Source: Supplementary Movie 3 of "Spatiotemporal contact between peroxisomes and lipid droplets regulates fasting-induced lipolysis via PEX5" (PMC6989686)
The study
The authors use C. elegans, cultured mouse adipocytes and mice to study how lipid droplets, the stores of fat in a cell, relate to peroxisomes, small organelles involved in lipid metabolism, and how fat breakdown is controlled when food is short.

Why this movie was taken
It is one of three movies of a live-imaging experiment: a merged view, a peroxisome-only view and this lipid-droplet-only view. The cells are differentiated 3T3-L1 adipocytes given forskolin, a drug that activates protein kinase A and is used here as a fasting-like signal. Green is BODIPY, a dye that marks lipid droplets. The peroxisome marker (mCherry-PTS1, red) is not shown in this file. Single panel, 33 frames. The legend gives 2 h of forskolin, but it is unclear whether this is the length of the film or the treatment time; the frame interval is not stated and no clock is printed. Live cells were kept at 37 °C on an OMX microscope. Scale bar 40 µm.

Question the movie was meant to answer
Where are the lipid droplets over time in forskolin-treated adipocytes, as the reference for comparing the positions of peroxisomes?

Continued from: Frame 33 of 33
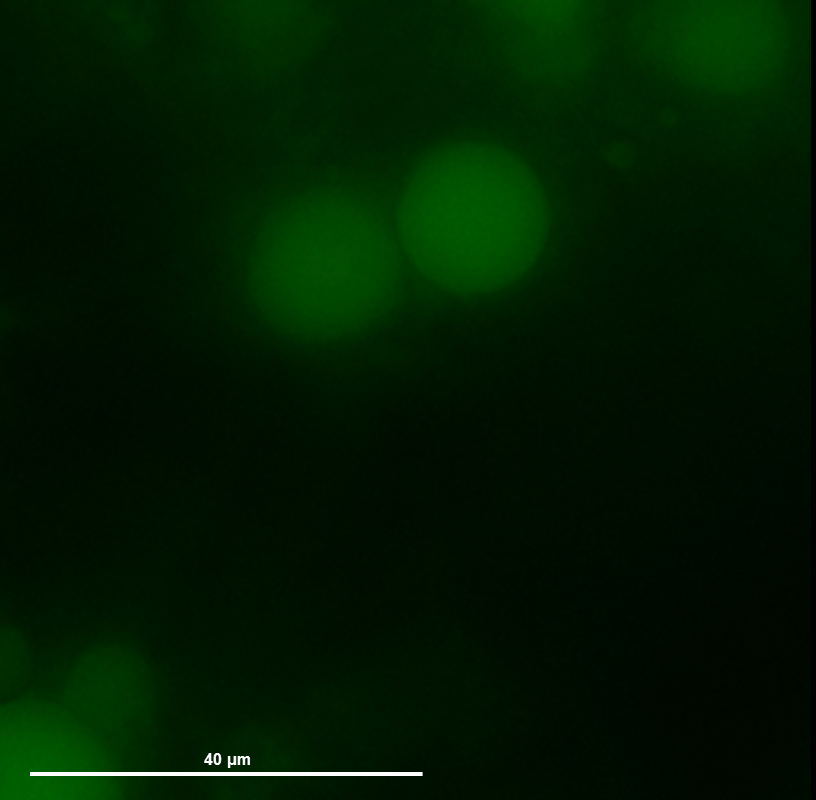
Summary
Adipocytes store triglyceride in lipid droplets. Forskolin is known to raise cAMP and activate protein kinase A, which loosens perilipin's restraint on lipases. Fatty acids are then released, and peroxisomes can oxidise some of them. The BODIPY-stained droplets show this store but not the signalling or the fatty acid flux.

In frame 1 the central adipocyte holds three large droplets: a main pair about 19 and 16 µm wide, their centres nearly 23 µm apart, and a third of about 14 µm. The companion peroxisome view outlines the cell around these three; the other large stores beside it belong to an adjoining, unlabelled cell. The pair shifts away from the clustered neighbour in frames 3–7. The third droplet then slides over the pair together with the adjoining cell's fat, and by frame 15 the larger droplet has blurred. It partly refocuses by frame 19, so that fading was reversible. From frames 23 to 31 the pair turns by more than 20°, at first inside a nearly steady cell outline; the cell then narrows and widens again by 2–3 µm. By frame 33 the centres are about 16 µm apart with no demonstrated fusion. BODIPY in the smaller droplet falls by about half to frame 17, then regains nearly a fifth by frames 23–25, so bleaching alone cannot explain the dimming. No frame interval is known, so rates cannot be given.

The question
The movie answers the question partly. Three large droplets sit separately within the central, peroxisome-labelled adipocyte. An adjoining cell holds more large droplets, and another neighbour carries a tight cluster; neither helps in locating this cell's peroxisomes. Frames 1–7 map the main pair best. The smaller droplet remains traceable to frame 33, but from about frame 15 the larger one's edge is often uncertain, and the third droplet largely leaves the field. Tiny droplets cannot be mapped reliably through the haze.

Because droplets move micrometres between sampled frames and change depth, peroxisomes must be compared with them in matched frames and planes. This file shows no peroxisomes, no untreated cells and no pre-forskolin baseline, so it cannot show recruitment or a forskolin effect.

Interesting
First, the paired droplets draw together without fusing. Their final spacing is less than the sum of their original radii, so they probably overlap in depth, although shrinkage or flattening could contribute. I am confident of the projected approach and unsure of contact. Z-stacks with a perilipin label would show whether their coats touch.

Second, droplets within one cell move unequally and even in opposite directions (frames 23–27) while its outline barely moves, and earlier shear crosses into the adjoining cell. This could reflect actomyosin tension, microtubule forces or changing adhesion. I am fairly sure that drift alone is insufficient, but unsure of the cause or of forskolin's role. Vehicle controls, fixed beads, a membrane label and cytoskeletal inhibitors would separate these.

Third, the crisper droplet measures smaller late in the film, about 15.4 µm against 16.3 µm, which would be roughly 15% of its volume if real. Most of the drop comes in frames 19–26, as the pair begins to turn, and a reversible swing of about 0.6 µm occurs in frames 1–10. Lipolysis is possible, but my confidence is low because a change of focal plane could produce most of it. Volumetric imaging with glycerol release, with and without an ATGL inhibitor, would test it.

